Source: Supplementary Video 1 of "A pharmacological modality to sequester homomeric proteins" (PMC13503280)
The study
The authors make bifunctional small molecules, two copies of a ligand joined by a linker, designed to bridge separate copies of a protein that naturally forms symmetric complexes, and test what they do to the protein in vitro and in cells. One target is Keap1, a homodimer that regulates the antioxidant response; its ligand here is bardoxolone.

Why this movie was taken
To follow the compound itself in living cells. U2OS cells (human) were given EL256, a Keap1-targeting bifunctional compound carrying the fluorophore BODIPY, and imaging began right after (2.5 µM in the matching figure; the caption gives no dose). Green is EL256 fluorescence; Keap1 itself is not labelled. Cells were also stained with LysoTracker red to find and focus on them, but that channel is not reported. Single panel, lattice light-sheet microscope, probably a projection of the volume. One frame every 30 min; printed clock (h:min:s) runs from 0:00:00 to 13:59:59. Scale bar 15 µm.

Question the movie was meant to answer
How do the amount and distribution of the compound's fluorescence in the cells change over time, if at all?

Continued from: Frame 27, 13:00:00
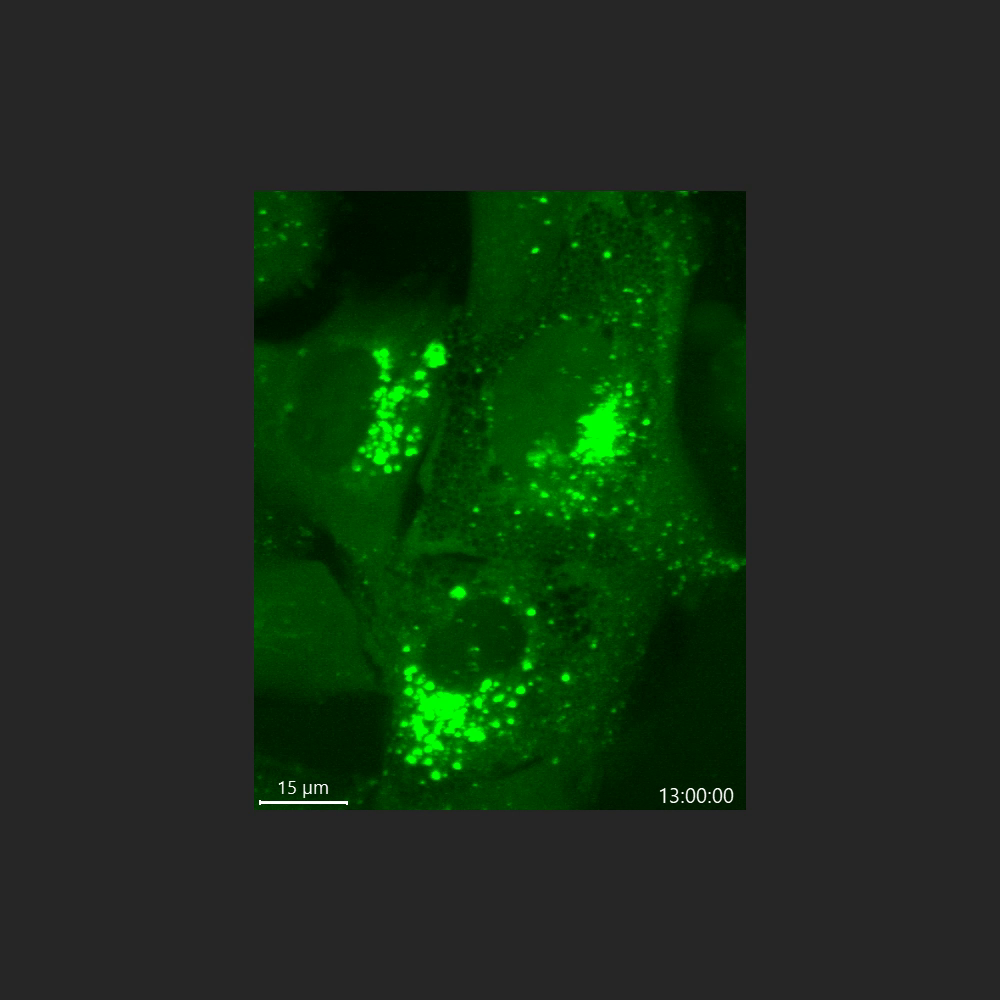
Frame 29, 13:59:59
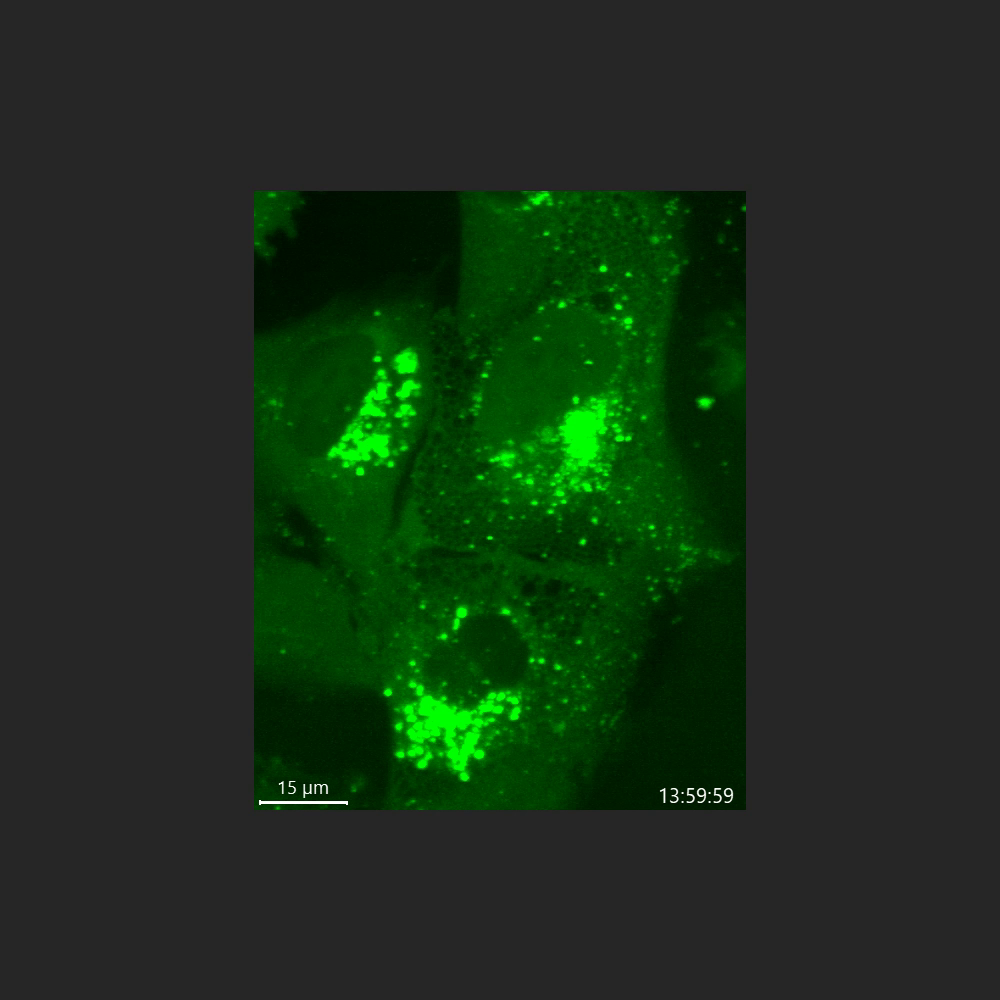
The cells end the movie with EL256 mostly held in crowded juxtanuclear compartments, while the diffuse pool has levelled off. In the upper left-hand cell, separate bodies pack into a wedge against the nucleus, nearly confluent at its lower end. The 4-µm body stays at the edge of this cluster, still distinct, so it could be an internalised aggregate or late endosome, or material on the surface. The lower cell's mass and the middle cell's core hold their places, with dark voids persisting nearby.

Not every cell is stable. The one at the upper left corner continues to draw back and is strongly ragged-edged by the end, through retraction or blebbing. The right-hand cell breaks up into ragged, faint patches, as a dying cell would, and a bright body about 3 µm wide appears in the gap beside it, perhaps debris; similar bodies lay next to this cell at 9:00 and 12:00.

Over 14 h, EL256 enters, spreads diffusely, then concentrates in growing, clustering compartments. Endolysosomal trapping fits best, but Keap1 assembly remains untested here without Keap1 labelling, LysoTracker overlap or a non-binding control.

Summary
Keap1 is a mostly cytoplasmic homodimer that, from other work, targets Nrf2 for degradation; bardoxolone blocks this. EL256 carries two bardoxolone ligands and could bridge Keap1 dimers, but this movie shows only the compound. At 0:00 the cells hold almost no diffuse EL256, and the few bright bodies are probably partly aggregates or debris. By 2:00–4:00 the compound fills the cytoplasm, leaves nuclei dimmer and enters fine puncta clustered beside them. From about 6:00 the diffuse pool rises only modestly, while puncta brighten and coarsen, reaching about 1 µm in the lower cell by 8:00. The middle cell instead gathers fine puncta into a juxtanuclear core from 7:00, probably by transport toward the centrosome. From 8:30 dark voids that exclude EL256 spread through the middle and lower cells. By 13:59:59 the lower and upper left-hand cells have also packed their bodies beside their nuclei. Trapping in endolysosomes explains this most simply, but lipid droplets, aggregates and Keap1 assemblies are not excluded.

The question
The movie clearly answers that EL256 fluorescence increases and redistributes. Nearly dark cells at 0:00 have diffuse cytoplasmic signal and fine puncta by 4:00, larger or clustered puncta by 8:00 and 11:00, and dense juxtanuclear masses at 13:59:59. Late gains lie mainly in compartments: from 6:00 to the end the diffuse signal rises by about half, while the punctate signal nearly triples. The amounts are only partly answered: these are display brightnesses, the brightest masses look saturated, a step at 3:30 also lifts cell-free background, and BODIPY brightness may depend on its surroundings or report a breakdown product. What the puncta are, and whether Keap1 is in them, is not answered, because neither Keap1 nor LysoTracker is shown and there is no non-binding control.

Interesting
First, dark round voids open beside the lower cell's nucleus and in the middle cell from 8:30–9:30, multiply until about 12:00 and persist. Similar voids are seen in several cells of Video 3, also EL256-treated, by 10 h. They could be vacuoles, as bardoxolone methyl makes from the endoplasmic reticulum in breast cancer cells (PMC4673258), or lipid droplets. I am confident they exist, but not that EL256 causes them. Vehicle-treated cells, a neutral-lipid dye and endosome and ER markers would test this.

Second, neighbouring cells package EL256 differently: the lower cell makes large bodies early, the upper left-hand cell follows later, and the middle cell keeps a core of fine grains. The lower left-hand cell cannot be compared, because its puncta group lies at the edge of view and is then lost. Lysosome content, Keap1 level or cell-cycle stage could set the differences. The difference is clear, its cause a guess; per-cell Keap1 and LAMP1 imaging would help.

Third, the right-hand cell, rounded by 5:30, shows no completed division, becomes ragged by 12:00 and is patchy at the end, while the upper left corner cell retracts. By contrast, one cell appears to divide normally at 3:00–4:00. Failed mitosis or toxicity could explain the rounded cell, which is probably dying. Confidence in the cause is low; chromatin and death markers across many treated and control cells would decide.

